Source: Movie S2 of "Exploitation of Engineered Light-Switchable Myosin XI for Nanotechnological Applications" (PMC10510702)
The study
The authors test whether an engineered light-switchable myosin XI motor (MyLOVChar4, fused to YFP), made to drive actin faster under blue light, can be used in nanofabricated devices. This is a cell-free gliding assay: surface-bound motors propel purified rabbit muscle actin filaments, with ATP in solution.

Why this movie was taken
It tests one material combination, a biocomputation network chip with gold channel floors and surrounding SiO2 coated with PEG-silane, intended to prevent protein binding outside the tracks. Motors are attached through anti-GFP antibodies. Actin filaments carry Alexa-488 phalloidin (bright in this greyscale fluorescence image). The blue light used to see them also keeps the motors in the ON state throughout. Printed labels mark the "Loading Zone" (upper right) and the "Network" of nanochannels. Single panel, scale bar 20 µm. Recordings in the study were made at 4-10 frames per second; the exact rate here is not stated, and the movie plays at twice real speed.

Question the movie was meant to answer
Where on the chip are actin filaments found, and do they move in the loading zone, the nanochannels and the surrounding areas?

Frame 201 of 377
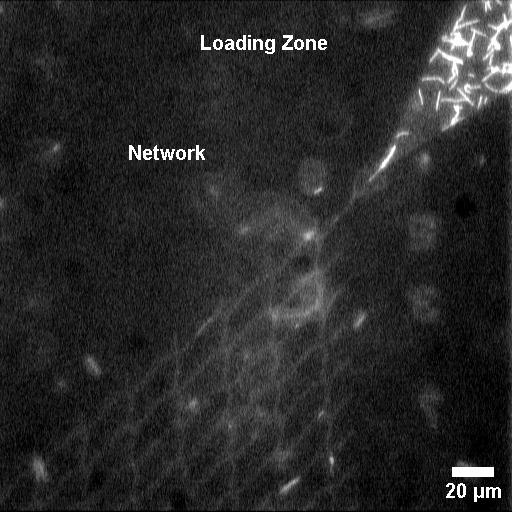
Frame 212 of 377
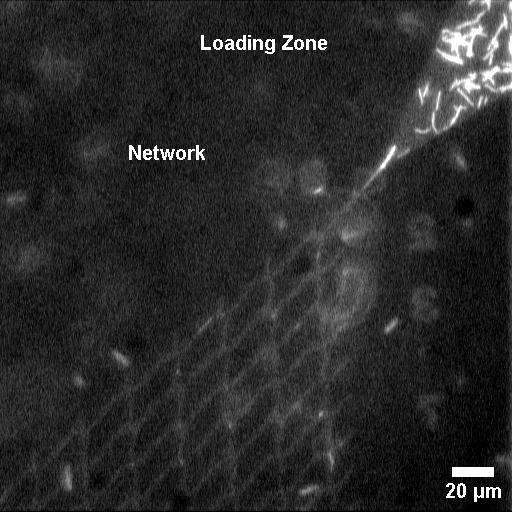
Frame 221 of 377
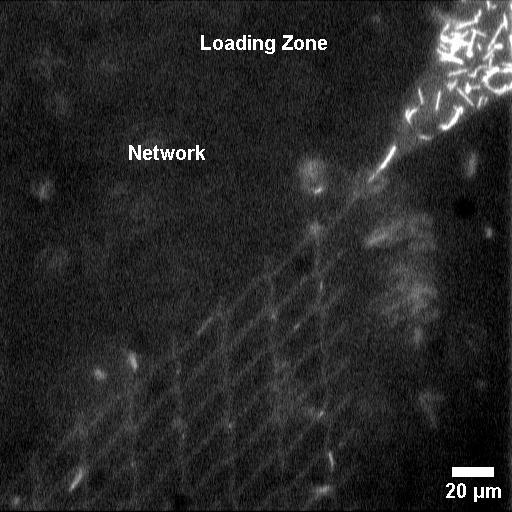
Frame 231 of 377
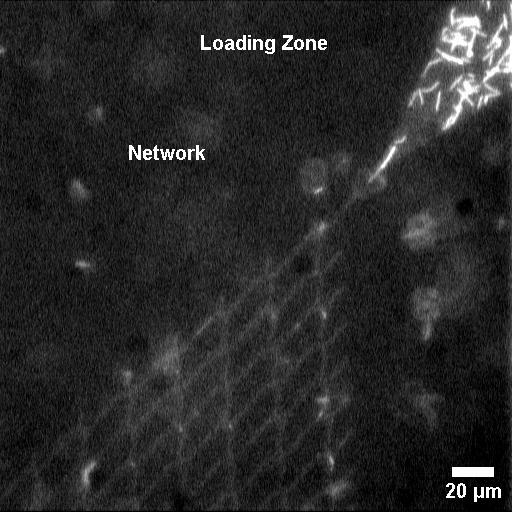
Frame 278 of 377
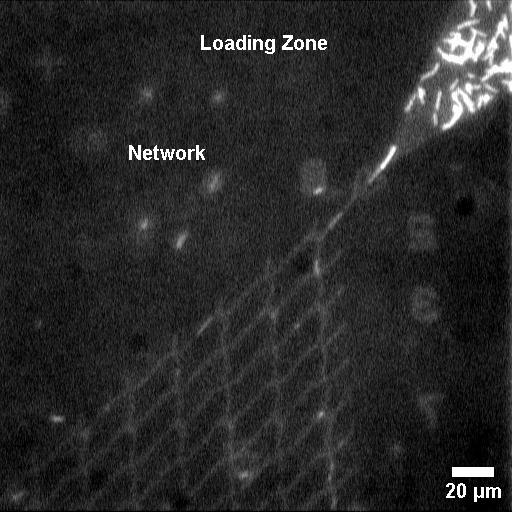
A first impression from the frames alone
The apparent jam may be a bypass: arrivals at the rear may simply glide past a stationary bundle. My notes describe a blockage that sheds pieces. Rough measurements on the contact sheets suggest another reading. Several filaments reach the rear, the bundle thickens, and a segment appears ahead at about the delay expected for uninterrupted gliding at the measured 1.5-1.7 µm per frame. Approximate pairs are arrival near 172 and segment about 32 µm ahead at 194; arrival near 231-235 and about 36 µm at 258, then about 59 µm at 269; arrival near 248 and about 29 µm at 269, then about 45 µm at 278; arrival near 325-330 and about 30-41 µm at 355. If so, the fixed bundle barely slows this traffic, and the exit is not truly jam-limited. Filament identity inside the bundle is not resolved, so this is inference from timing.

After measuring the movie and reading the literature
Some actin filaments glide past a stuck bundle
At the mouth of one nanochannel chip, a clump of actin that never moves looks like a traffic jam, but six of eight arriving tracks led on to the far side, three of them without delay, while two were stalled or turned back.

What could not be tested comes first. Filaments are one colour, so identity through the bundle rests on continuity. There is one site, one movie and no bundle-free control. Conservation of actin was clear for one filament, D, and came out against for C.

The funnel that feeds this nanochannel network carries a bright streak of actin at its tip that does not move; its edges stay within 2 px from frame 188 to 322. The first reader asked whether filaments jam there or simply pass.

Of eight arriving tracks in frames 160-345, six continue ahead. A full-rate kymograph shows diagonal steps crossing the static band and running on as tracks in the channel. With the static bundle subtracted, the moving filament is cleanly seen inside it in three of six: D, F and E, the last lying beside the bundle as a second strand. A test that needs no chosen events finds a best forward speed of 1.90 um/frame inside the bundle, with variance 0.617 against 0.445 backward and at most 0.470 in 200 shuffles; the open channel gives 1.79.

Passage is not free for all. Over 16.7 um, B2, D and F took 8-10 frames, as expected for undisturbed gliding; H, C and E took 13-15. Two of eight failed: a long filament partly turned away, partly stalled and lifted off (160-186), and a short one turned back at 208-212. The first reader's 172 to 194 pair is wrong.

Measurements against the bypass: C's loss of signal; mixed cross-correlation; and bundle signal that swings by 2-3k, about half a filament's mass. One fall goes with a background rise; the other, over the H/G events, is unexplained though later reversed. Shedding or replacement therefore remains possible for C, H, B2 and merged E. The 6/6 timing match (P = 0.0003) used hand-seeded tracks and a window set afterwards, so it is descriptive.

Why the bundle is stuck, and whether filaments pass beside or over it, is untested. The paper does not mention it; Fig. 7c saturates this spot, and Fig. S4 and Fig. 8 show other chips. The other two movies lack the geometry. In open gliding assays actin collisions already cause only slight deflection, and microtubule networks show sticking and wrong turns. What remains new is one leaky plug at a nanochannel mouth: known behaviour in a new setting, useful to device builders, modest as biology.

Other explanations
1. Jam that sheds held actin: about 7% for D, E, F; about 20% for at least one of B2, H, C. For: C's loss of signal, the 2-3k swings in bundle signal, E splitting into two ahead (353-359), bundle changes before frame 187. Against: steps start at the rear and traverse; edges do not retreat; by eye on the kymograph, no exit in 187-355 lacks an earlier arrival.
2. Push-and-replace: about 5% for D and F, about 15% for C or merged E. Against: the step travels with a finite delay and D keeps its length. Not excluded for C or E.
3. Floating actin or display artefact: about 3% for D, E, F. Floating actin does cross the area, and blurs C, but does not follow the channel bends. 1-16 bundle pixels per sampled frame are saturated.

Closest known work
Nearest opened: PMC5489493 (passages read): in actomyosin gliding assays two-filament collisions give only a minor change of direction, and filaments enter and leave clusters. Same: gliding actin is not stopped by other actin. Different: open surface, moving clusters. Left as new: one fixed bundle at a nanochannel mouth, with 6 of 8 tracks passing.
PMC9585575 (passages read): microtubules in networks get stuck, curl and leave in a wrong direction; same stalling and turning, different motor, no bypass in those passages.
PMC13690612 (passages read): counts stuck and detached microtubules at junctions; no bypass there.
PMC3413815 (passages read): review; swarms and bundles, no bypass there.
PMC12867714, PMC9920894: seen in search only. Six searches were run; absence from print is not established.

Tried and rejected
Two-point cross-correlation: mixed, partly because some filaments enter by the right wall, off the traced line. Ridge tracking: wandered off many tracks; used for none of the six transit times. Drift block at frame 120: a 72 px jump while neighbours were below 1 px, taken as failed registration. Shear-stack in core or tip alone: not decisive. C brightness as conservation test: came out against, with a floating object overlying. Conversion to um/s: not made, as the frame rate of this movie is not stated. The earlier draft's statement that the bundle showed no stepwise loss was too strong and is withdrawn.

